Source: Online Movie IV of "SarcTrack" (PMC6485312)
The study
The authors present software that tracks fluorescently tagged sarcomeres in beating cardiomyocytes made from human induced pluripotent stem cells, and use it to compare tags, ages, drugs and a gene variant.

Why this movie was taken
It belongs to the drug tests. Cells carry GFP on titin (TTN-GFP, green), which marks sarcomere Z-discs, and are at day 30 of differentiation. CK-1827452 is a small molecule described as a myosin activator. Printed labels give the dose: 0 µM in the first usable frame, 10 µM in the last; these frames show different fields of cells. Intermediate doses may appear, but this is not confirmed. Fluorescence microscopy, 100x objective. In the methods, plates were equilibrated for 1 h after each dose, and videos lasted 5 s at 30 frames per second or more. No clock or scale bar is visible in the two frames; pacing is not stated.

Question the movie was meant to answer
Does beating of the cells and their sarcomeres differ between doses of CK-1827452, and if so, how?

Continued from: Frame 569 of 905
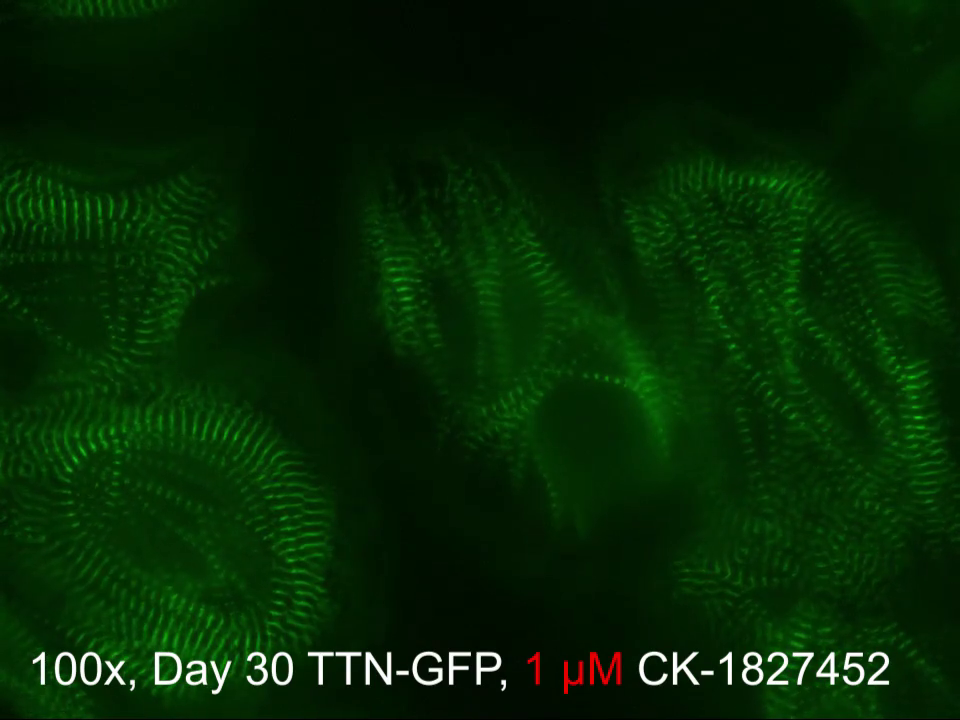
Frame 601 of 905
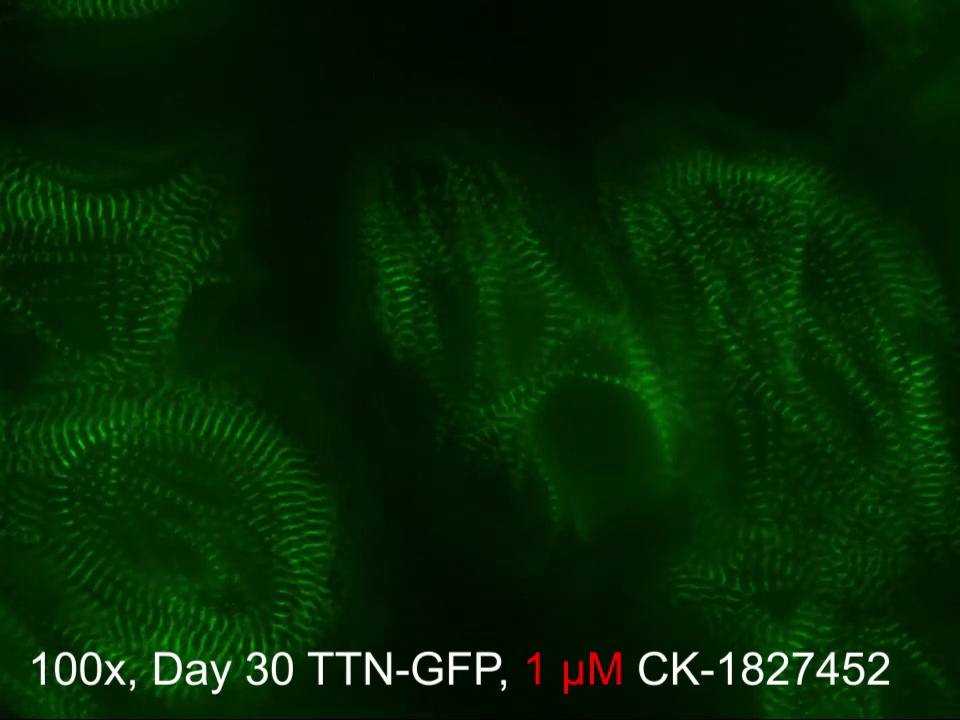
The 1 µM cells relax from the peak of a contraction and then rest. The rounded cell's hoop, the central cell's curved edge and the right-hand cell's bundles move back outward together, passing halfway by about frame 580, and nearly all of the excursion is recovered by about frame 590. The lattice then holds still to the present frame.

The last nine-tenths of re-extension takes roughly 15 frames, about twice as long as in the untreated cell. Slowly detaching heads, as omecamtiv mecarbil is known to cause, would produce this, though a slower fall in calcium or stiffer attachments in these particular cells could do the same.

The hoop returns to within a small fraction of a sarcomere of the position it held before the beat, as expected if calcium falls and most heads leave actin. The cells therefore keep a true rest phase at this dose. Steady tension that was present in both pauses would not show as movement, so it cannot be excluded.

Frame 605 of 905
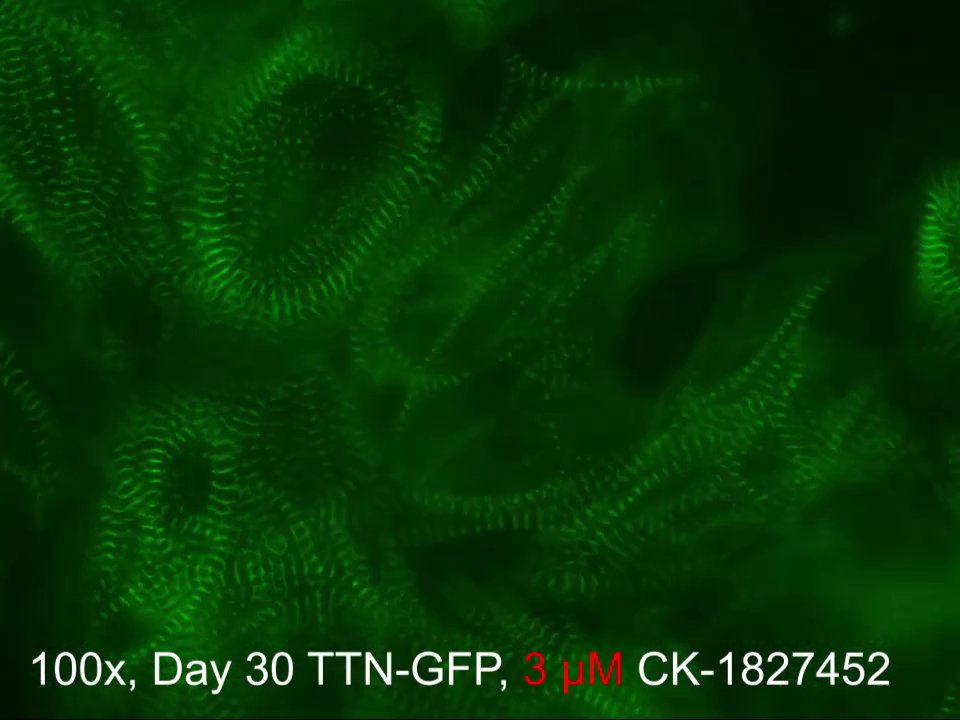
The 1 µM cells stay still to the end of their sequence, and the movie moves on to different heart muscle cells at 3 µM CK-1827452, so the new layout is again not a drug response. TTN-GFP resolves regular Z-discs in most of these cells, showing that sarcomeres remain ordered at this dose. One cell has built an oval hoop of myofibrils around a titin-poor interior crossed by fine rows of Z-discs. Beside it, slender fibrils run nearly parallel, and a branched bundle narrows to a tip that is probably an adhesion. These straighter fibrils should reveal serial shortening more readily than the hoop.

In other work, micromolar omecamtiv mecarbil can hold enough myosin heads on actin to slow relaxation and reduce shortening, because bound heads resist filament sliding. A smaller excursion, or fibrils that never fully re-extend, would fit that. Whether these cells are resting or already under residual tension is not yet known.

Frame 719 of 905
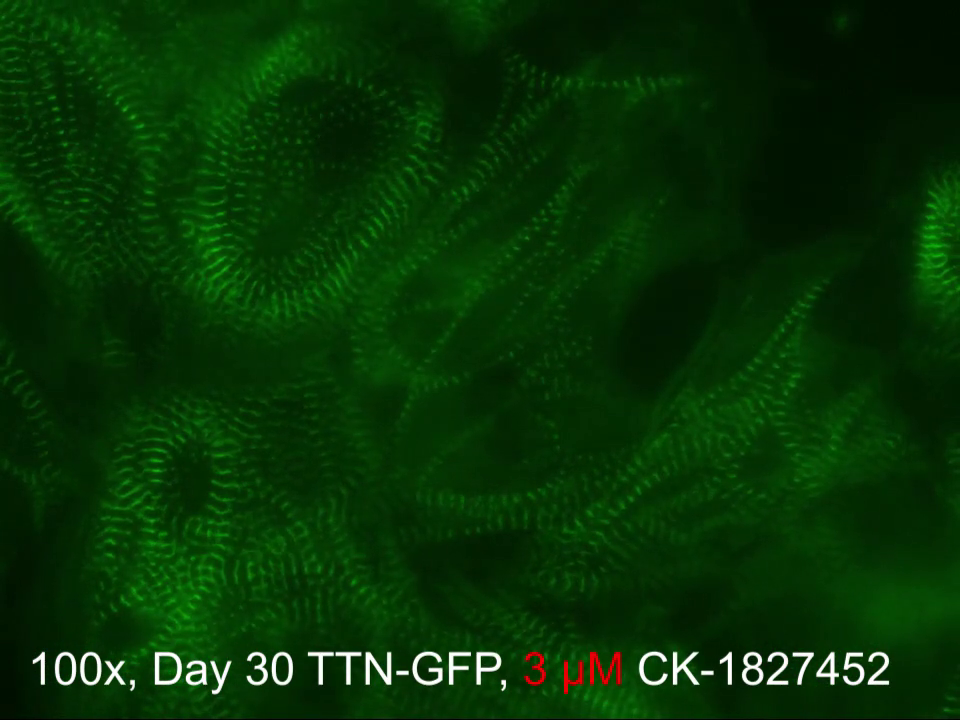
At 3 µM, these heart muscle cells are in nearly continuous slow motion, with two full contraction cycles in this interval. Extended at first, they begin to shorten near frame 610, are most drawn in near 633, and re-extend by about 661. They shorten again from about 668 to 691, and re-extend by about 717. In both contractions the oval cell's hoop cinches inward on its left, lower and right sides, by about half a sarcomere where it moves most, and its perimeter shortens by 2 to 3%. The slender fibrils beside it shorten in step, and the branched bundle and a lower sheet of myofibrils shift on the same timing.

Shortening starts abruptly but takes about 23 frames to finish, compared with roughly 8 to 11 without drug, and re-extension takes about as long or longer. Little time is left for a flat pause. This is what prolonged attachment of omecamtiv-bound heads would be expected to do: relaxation is barely complete when the next beat, about 58 frames after the last, begins. Some bundles lengthen while the hoop shortens, so part of the motion in this crowded field is passive stretching by neighbours.

The amplitude of the hoop's movement is no smaller than at lower doses, so the drug has slowed the cycle here more clearly than it has weakened it. The present frame is close to full extension, and the Z-discs remain ordered.

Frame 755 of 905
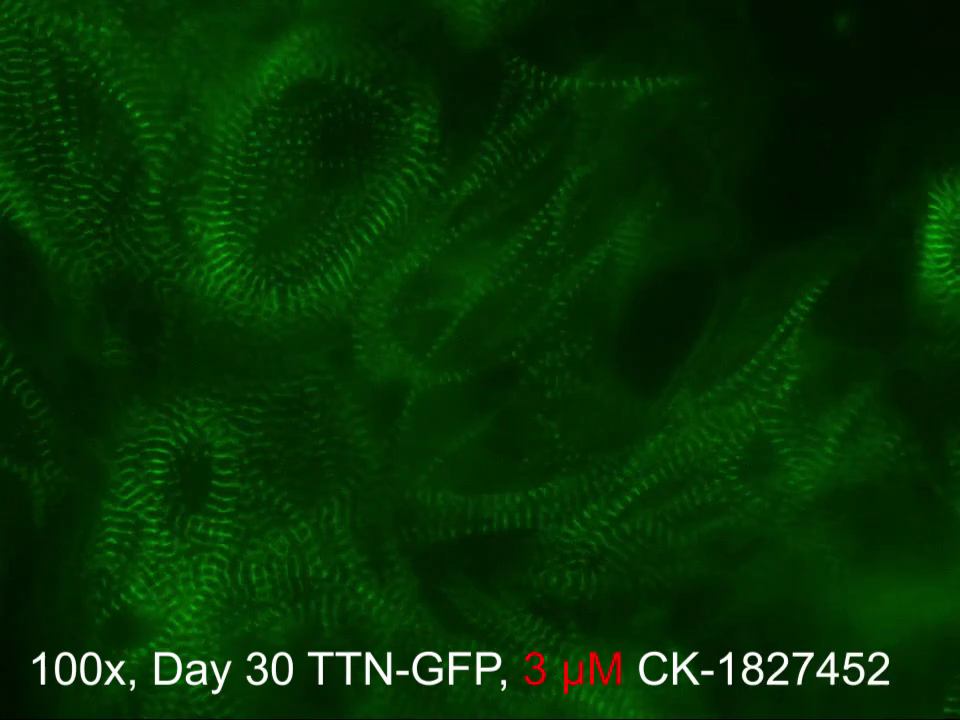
At 3 µM, these heart muscle cells stay extended for a few frames and then go through another slow contraction, the third at this dose. Around frame 726 the oval cell's hoop, the slender fibrils, the branched bundle and the lower sheet of myofibrils all begin to move within about four frames. The hoop's left and lower sides draw inward by about half a sarcomere and are furthest in near frame 749. By the present frame the lower sheet and the branched bundle are starting to move back, while most of the hoop is still drawn in.

The shared abrupt start across cells suggests an electrical trigger followed by calcium release, with pulling between cells adding to it. The third onset again comes about 58 frames after the one before, so the rhythm is steady even though each contraction fills most of the cycle. Full extension now lasts only about 10 frames.

Shortening takes more than twenty frames, which fits drug-bound heads that hold on and drag against sliding, but the excursion is not small, so sliding is slowed more evidently than prevented. The thin filaments still switch off enough for re-extension in each cycle, which argues against permanent contracture, though some tension could remain at full extension.

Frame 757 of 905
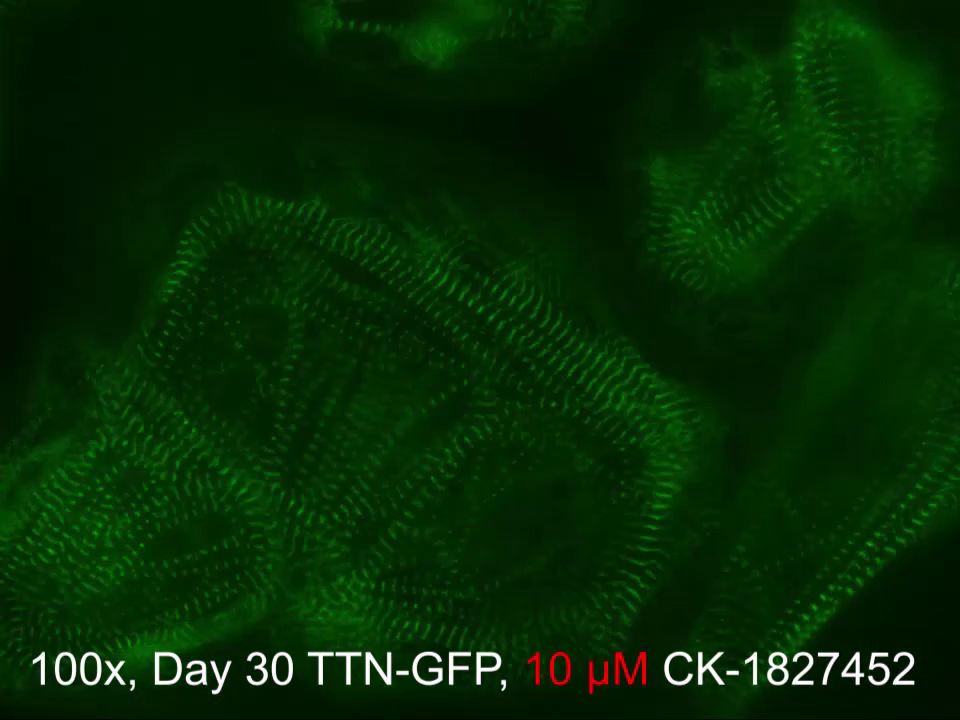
The movie cuts away just as some of the 3 µM cells begin to re-extend, and moves to different heart muscle cells at 10 µM CK-1827452, the highest dose shown. TTN-GFP still resolves regular Z-discs, so these sarcomeres remain ordered even here. The large polygonal cell has built a thick band of myofibrils along one edge, with Z-discs lined up across neighbouring fibrils. The band turns at the cell's corners, which are probably adhesions, while thinner fibrils cross the interior on several axes. A long, fairly straight bundle in the cell at lower right should show serial shortening most directly.

In other work, omecamtiv mecarbil suppresses the power stroke of the heads it binds, and those heads stay attached about five times longer and cooperatively keep thin filaments active; when most heads are drug-bound, force falls (PMC6155018). Small, slow beats or persistently shortened sarcomeres would fit that, but the beat phase is unknown and resting spacing cannot be compared across different cells.

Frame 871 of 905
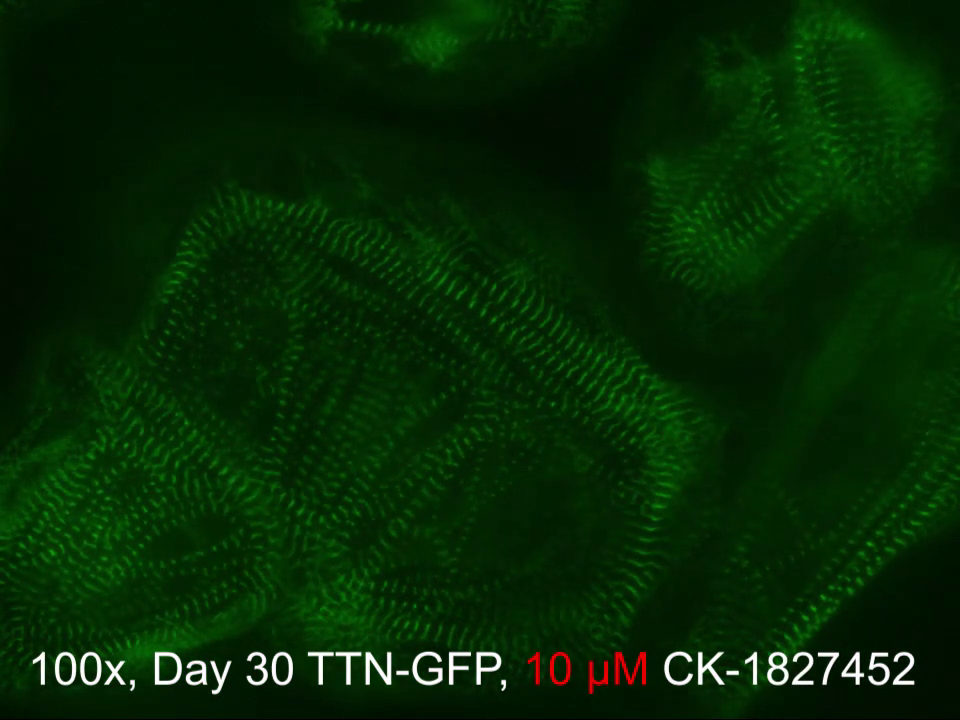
At 10 µM, these heart muscle cells still beat, but the movement is very small and slow. Their sarcomeres lengthen slightly until about frame 785, shorten to a minimum near 815, re-extend until about 847, and then shorten again, still close to minimum length now. The average change is under 1%, compared with a little over 2% at 1 µM. The marginal band of the large polygonal cell, the cell above it to the right and the cell at lower left all follow the same cycle, with two onsets about 65 frames apart. That shared timing makes a slow focus drift an unlikely cause and suggests that the cells are still triggered together.

The marginal band and its corners shift by no more than about a tenth of a sarcomere, so the outline looks still. The thin rows of Z-discs in the interior also slide and change sharpness, partly out of step with the beat, which may be slow creep or a change in cell thickness.

No flat rest phase is visible; shortening and re-extension fill the whole cycle. Little and slow sliding is what drug-bound, long-attached myosin heads would be expected to allow at this dose, and they may hold some tension throughout, which this view cannot measure. The Z-discs stay ordered, so any such tension has not visibly torn the sarcomeres.

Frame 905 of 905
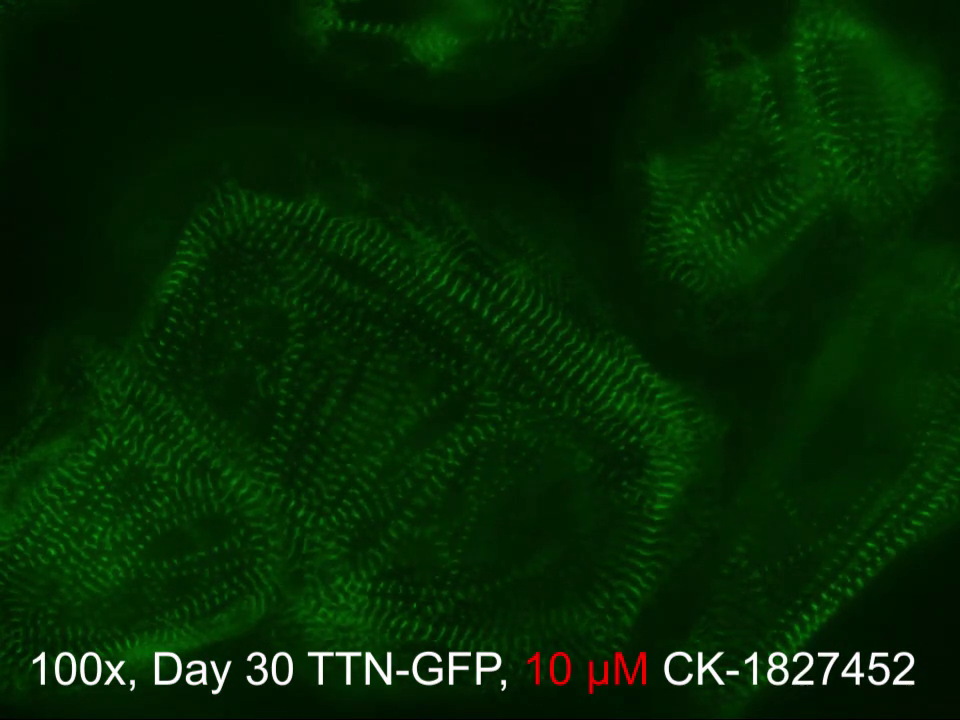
At 10 µM, these heart muscle cells finish their second weak shortening near frame 877 and then slowly re-extend to the end of the movie. The large polygonal cell's marginal band and the cells above and below it lengthen together by roughly 1%. The outline and corners hardly move, and some thin inner Z-disc rows keep sliding or become fainter, only partly in step with this cycle. The re-extension is still under way after almost 30 frames, which fits slowly detaching, drug-bound heads.

Across the movie, the contractions become longer as the dose rises. At half-height they last about 15 frames without drug, 16 at 0.1 µM, 22 at 0.3 µM, 24 to 26 at 1 µM and 30 or more at 3 µM, where the flat pause between beats almost disappears. Shortening is largest at 0.3 µM and becomes very small only at 10 µM. That fits omecamtiv mecarbil holding heads on actin longer and, when most heads are drug-bound, limiting sliding. Each dose shows different cells, so geometry and cell-to-cell differences remain alternatives. Sarcomere order survives at every dose.

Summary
Heart muscle cells pull Z-discs together when calcium exposes actin to myosin, and re-extend when myosin heads detach. TTN-GFP marks those Z-discs. The untreated cell (frames 1 to 151) beat every 47 frames or so, with brief contractions peaking near 13, 63 and 109, a flat extended pause after each, and a fourth starting near 147. Each later dose shows different cells. At 0.1 µM (from 153) a crowded group beat near 176–197 and 238–259 and began again near 291. At 0.3 µM (from 303) cells made larger, longer contractions near 331–360 and 383–411, and a buckled fibril pulled straight each time; another beat began near 448. At 1 µM (from 455) slow beats peaked near 505 and 567, with full re-extension between them. At 3 µM (from 605) slow cycles, most drawn in near 633, 691 and 749, left almost no pause. At 10 µM (from 757) only weak, slow cycles of under about 1% shortening remained, with minima near 815 and 877. Z-discs stayed ordered at every dose. Each dose lasts about 150 frames, which would be 5 s if the clips run at the 30 frames per second given in the methods.

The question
Yes, beating differs between the doses shown, and the clearest difference is in duration. Contractions at half-height lasted about 15 frames without drug, 16 at 0.1 µM, 22 at 0.3 µM, 24 to 26 at 1 µM and 30 or more at 3 µM. Re-extension took about twice as long at 1 µM as without drug. The flat pause shrank and was nearly gone at 3 µM. Shortening was largest at 0.3 µM (about 4% on average, compared with 1 to 2% at 0 and 0.1 µM and a little over 2% at 1 µM) and fell below about 1% at 10 µM. The interval between beats changed less, from about 47 frames to between 52 and 65, and followed no clear dose order. This agrees with other work in which omecamtiv mecarbil prolongs actin attachment, slows contraction and relaxation at micromolar doses, and inhibits force when most heads are drug-bound (PMC6155018, PMC8041714). However, each dose shows one field of different cells, so the movie illustrates a dose effect but cannot prove it. At 3 µM some bundles lengthened while others shortened, so an average shortening for that field means little. Steady tension between beats was not measured.

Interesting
1. Duration and size separate. From 0 to 3 µM the contraction grew longer, but its size rose and fell, and only at 10 µM (757–905) was it nearly lost. Longer attachment may first add cooperating heads and later hold back sliding. The durations are clear; the mechanism is a guess. Following the same cells through the dose series with calcium imaging would test it.

2. In a 0.3 µM cell a thin fibril buckled at rest and straightened in every beat (for example 327, 347, 369, 399). Such a fibril would spend part of its shortening taking up slack, so Z-disc spacing and cell movement would underestimate each other's timing. The buckling is clear; its effect on force is a guess. Traction measurement alongside per-sarcomere tracking would test it.

3. Hoops of myofibrils cinched inward at 1 and 3 µM (505, 567, 633, 691, 749), by up to about half a sarcomere. Neighbouring cells started moving within a few frames of one another at 0.1 to 3 µM and cycled together at 10 µM. Electrical coupling is likely, but mechanical pulling clearly contributes where bundles lengthen. Calcium imaging with a gap-junction blocker, then with contraction blocked, would separate these.

